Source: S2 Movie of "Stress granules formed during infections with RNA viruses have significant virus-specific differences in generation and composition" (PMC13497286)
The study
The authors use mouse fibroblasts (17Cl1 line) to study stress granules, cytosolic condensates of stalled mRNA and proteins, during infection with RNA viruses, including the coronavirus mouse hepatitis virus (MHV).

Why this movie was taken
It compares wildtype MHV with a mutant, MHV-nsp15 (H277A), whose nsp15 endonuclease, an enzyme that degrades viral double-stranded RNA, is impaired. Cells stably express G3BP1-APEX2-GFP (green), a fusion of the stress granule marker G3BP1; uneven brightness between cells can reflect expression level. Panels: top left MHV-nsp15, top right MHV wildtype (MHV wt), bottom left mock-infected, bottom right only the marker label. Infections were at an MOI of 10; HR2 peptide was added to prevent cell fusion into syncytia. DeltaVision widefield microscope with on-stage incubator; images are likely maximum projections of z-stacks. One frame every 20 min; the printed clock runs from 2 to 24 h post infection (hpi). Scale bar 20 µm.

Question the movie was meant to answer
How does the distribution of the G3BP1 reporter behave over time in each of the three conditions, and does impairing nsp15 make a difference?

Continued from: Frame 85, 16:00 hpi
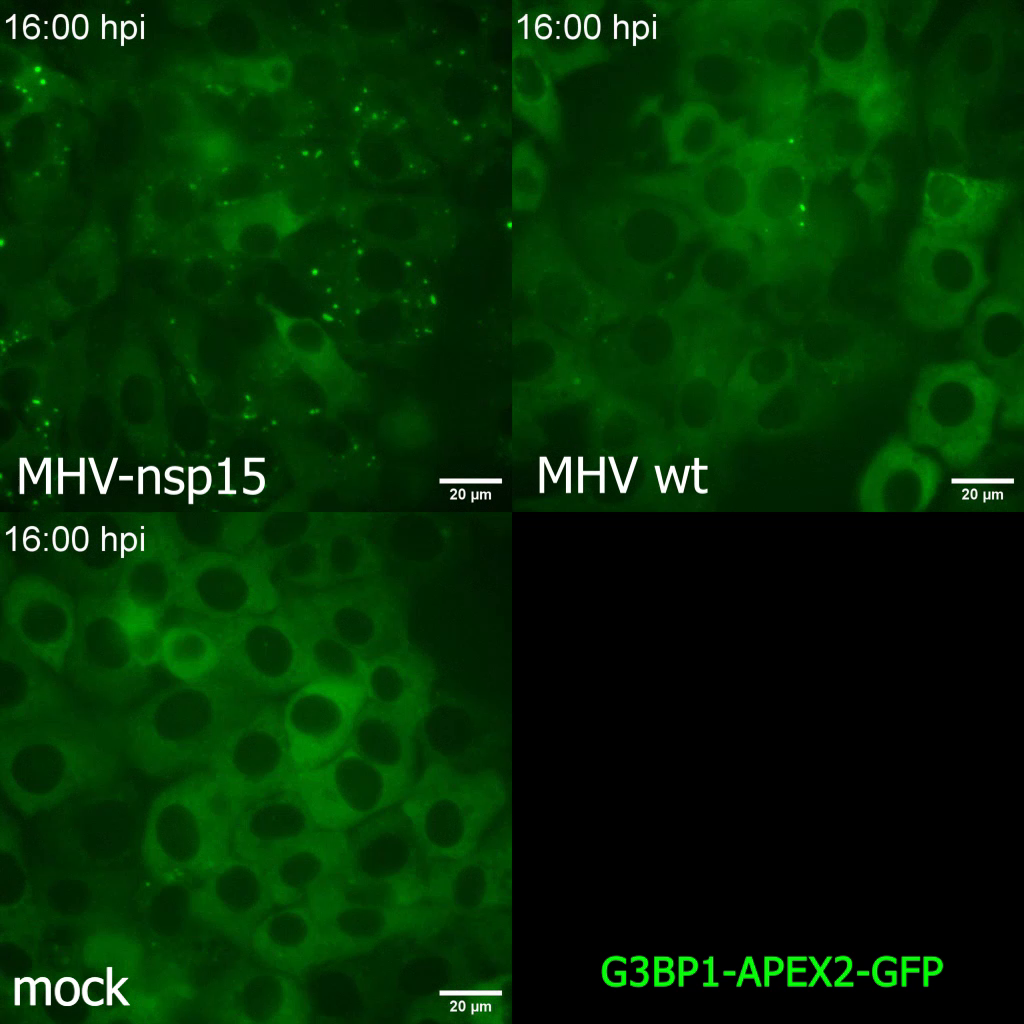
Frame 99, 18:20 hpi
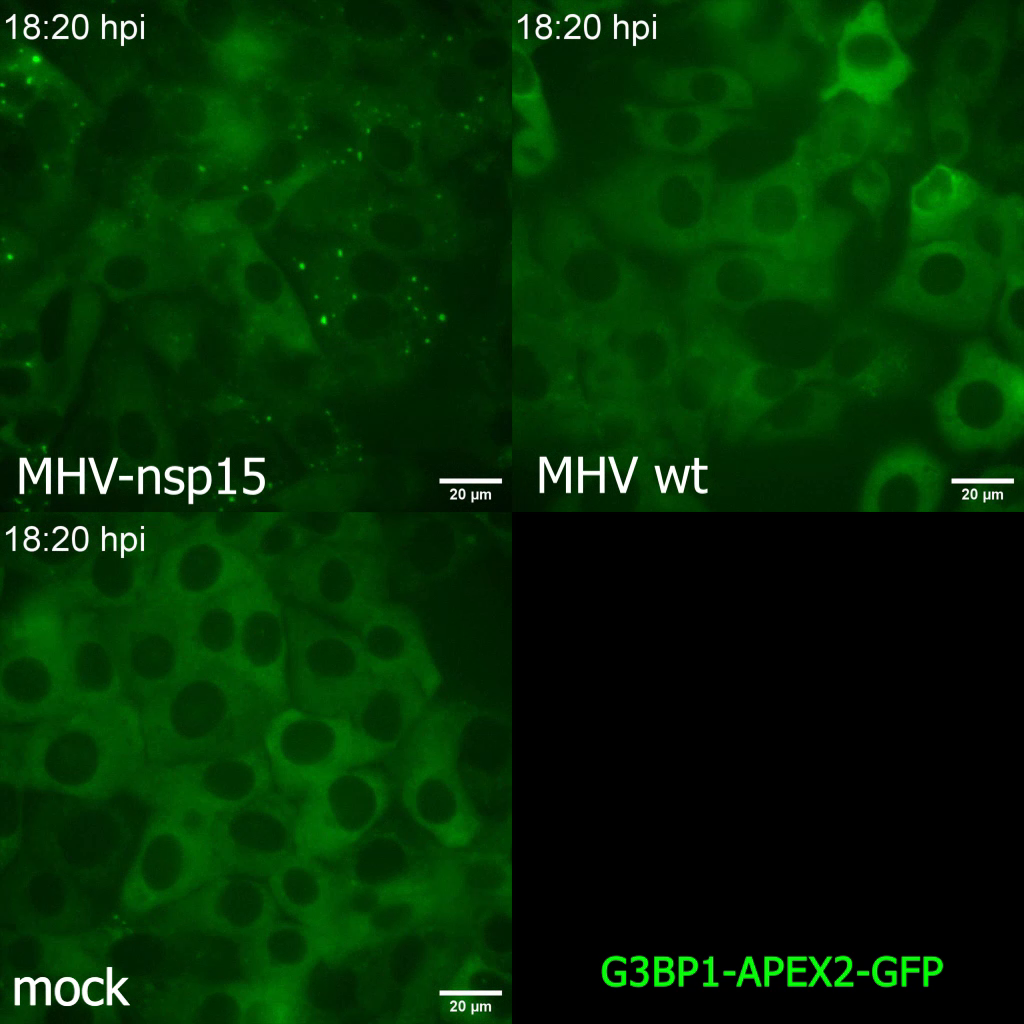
Stress granules in MHV-nsp15 cells are now declining, but slowly and unevenly, whereas wildtype-infected cells have almost finished releasing G3BP1. Foci still surround the nuclei on one side of the MHV-nsp15 group and in a cell at the opposite upper edge, but they thin out among the lower cells. Eased sensing, feedback on eIF2α or less viral RNA could each explain this. A brightly expressing early responder near the top contracts around its remaining foci by 16:40 and blurs out of focus by 17:40, perhaps detaching. The two granule-free daughters stay smooth as they spread, consistent with escape from infection.

In wildtype infection, the second responder's dots dwindle steadily and leave only faint traces by 17:20, so even the most stable condensate there was reversible. The cell itself is still spread, with a clear nucleus, at 18:20. The first responder lacks distinct granules but shows a bright, uneven rim around a distorted nucleus, perhaps folding or distress. A small smooth neighbour rounds at 16:20, and two small cells lie there by 17:00, so division is likely.

Mock daughters spread without granules; another mock cell rounds at 17:20 and then blurs, its outcome unresolved.

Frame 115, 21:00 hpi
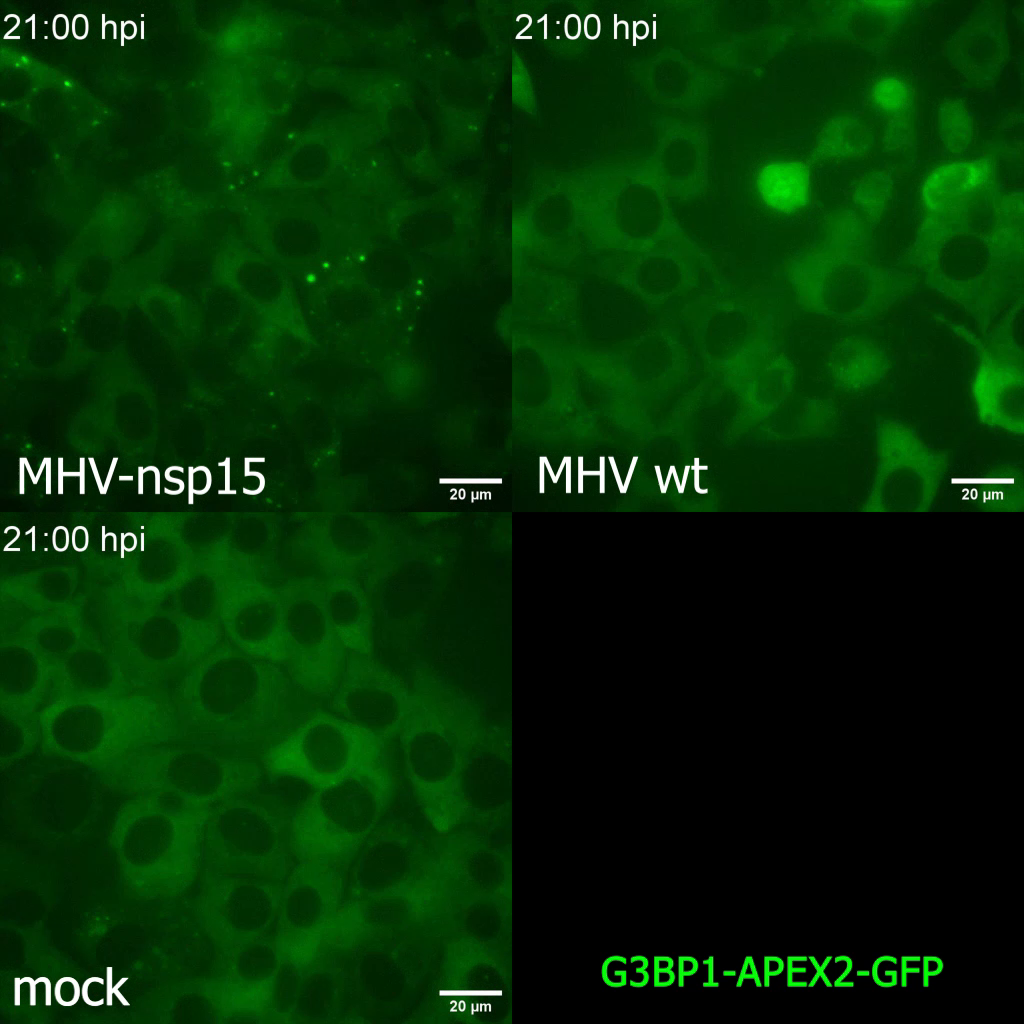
Some wildtype-infected cells are now dying or losing adhesion, hours after most of the field returned G3BP1 to the cytosol, so releasing granules has not ensured survival. The clearest death is that of the second strong responder itself. Spread at 18:20, about an hour after its last granules faded to traces, it is contracted and blebbing by 18:40. It keeps blebbing for over 90 min and is a compact bright sphere by 21:00, without dividing. This resembles apoptosis, and its brightness probably reflects compaction rather than condensation. A small bright sphere appears nearby, adjacent cells shrink, and a dim cell lower down contracts, while a bright neighbour retracts, leaving a thin tail. The first responder keeps its distorted bright rim, making distress more likely than simple folding. Virus-induced damage is likely, as mock cells stay spread.

MHV-nsp15 cells continue to dissolve their stress granules: the large cluster on one side dwindles to under a dozen foci, while others persist at the upper edge. Most remain spread, despite the earlier collapse of one granule-bearing cell, possibly because the mutant replicates less, but neither replication nor viral load is measured. Mock cells stay granule-free.

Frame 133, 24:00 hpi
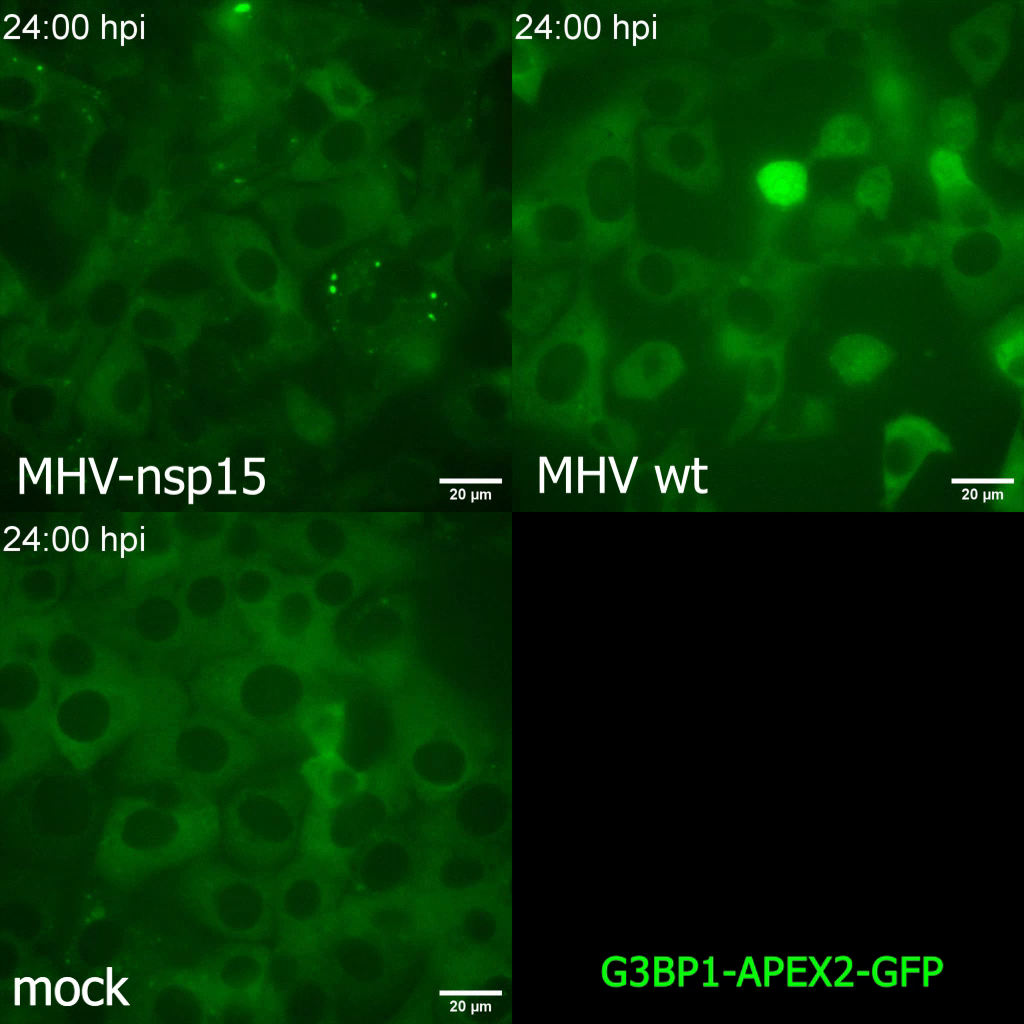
Wildtype-infected cells keep dying or detaching with G3BP1 soluble, while the last MHV-nsp15 stress granules linger in a few cells. The spread wildtype-infected cell near the group's centre contracts by 23:00, blurs by 23:20 and is gone by 24:00, leaving bare space. The bright sphere never respreads, which supports death, and the first responder shrinks into a compact mass. The bright neighbour that retracted at 21:00 rounds, becomes lobed and partly respreads, and another cell below it rounds at 22:00, forms a broad double mass at 22:20 and reappears as a smaller, spreading cell. Both probably divided at the field's edge, so some cells remain healthy.

In MHV-nsp15, one cell keeps about five large foci with finer puncta, those at the upper edge weaken, and most cells stay spread. Mock cells form no granules, and one divides between 22:20 and 23:00. Beside it another mock cell turns ragged at 21:40 and shrinks to a small remnant by 22:40, so occasional cell loss also occurs without virus.

Overall, impairing nsp15 makes granules longer-lasting, and more widespread in these fields, probably through prolonged double-stranded RNA sensing, though wildtype infection also triggers a transient response. Whether granules protect cells remains untested here.

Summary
G3BP1 stays soluble while translation runs. When initiation stalls, exposed mRNA condenses with it into stress granules, in other work often because PKR senses double-stranded RNA and phosphorylates eIF2α. In all three conditions most fibroblasts keep G3BP1 dispersed until about 5 hpi, probably while viral RNA is scarce or sheltered. From 05:00 to 05:20 a few infected cells condense it. Granules then spread from cell to cell, reaching most MHV-nsp15 cells by 08:20, but fewer wildtype-infected cells, and more patchily. Some foci coarsen or merge, and the surrounding cytosol can dim, as expected of recruitment from the soluble pool. Cells are out of step: the earliest MHV-nsp15 responders have dissolved most of their granules by about 09:20, while others are still granular.

Both fields carry most foci at about 08:40. The wildtype-infected field falls to about half by 10:40 and is almost clear by 16:00; its last conspicuous foci fade near 17:00. MHV-nsp15 foci decline more slowly, to about half by 14:00, hold until about 17:00, and persist in a few cells at 24:00. One granule-bearing MHV-nsp15 cell collapses at 13:00, and several wildtype-infected cells round up, bleb or disappear from 18:40. Mock cells migrate and divide without assembling granules; one shrinks away after 21:40.

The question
Impairing nsp15 makes a visible difference. G3BP1 stays diffuse in mock cells, condenses transiently in wildtype-infected cells, and condenses in more MHV-nsp15 cells and for longer. Onset is similar in the two infections, so persistence separates them best. Breadth is a weaker criterion: in the paper's companion movie, MHV (presumably wildtype) gives widespread granules by about 07:00, yet these too are nearly gone by 14:00. The movie answers clearly for this field of each condition: 04:40 shows the largely shared diffuse state, 08:20 both responses, and 14:00 the strongest contrast. It answers only partly in general, because there is one field per condition and no infection marker. It does not show the mechanism: double-stranded RNA, PKR and eIF2α are not measured, and other granule markers are absent. A link is plausible, since nsp15 activity is reported to evade PKR–eIF2α translation shutoff (PMC11975131).

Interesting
A strongly expressing wildtype-infected cell merges two bodies beside its nucleus into one about 3 µm across, which outlasts most neighbours' foci, shrinks from about 12:00 and fades to traces by 17:20. The same cell contracts and blebs at 18:40. Resumed translation may favour viral spread and damage, or the two events may be unrelated. I am confident of the order in this cell, but not of a causal link. Live caspase and viral reporters, with puromycin labelling of translation, would test it, as would G3BP1/2 knockout.

One MHV-nsp15 cell stays granule-free and divides near 14:00, and its daughters remain smooth. It probably escaped infection or carries little viral RNA, although poor sensing is possible. The division is near certain; its explanation is not. A fluorescent virus or endpoint viral RNA staining, combined with lineage tracking and PKR staining, would distinguish these.

The first two MHV-nsp15 responders lose most of their granules within about three to four hours, although the population stays granular for much longer. Long persistence may therefore come partly from staggered onset, not only from longer responses in each cell. Their nuclei stay well defined, so a focus shift is unlikely, but these are two cells. Tracking granule lifetime cell by cell in both infections, with a viral reporter, would separate the two explanations.

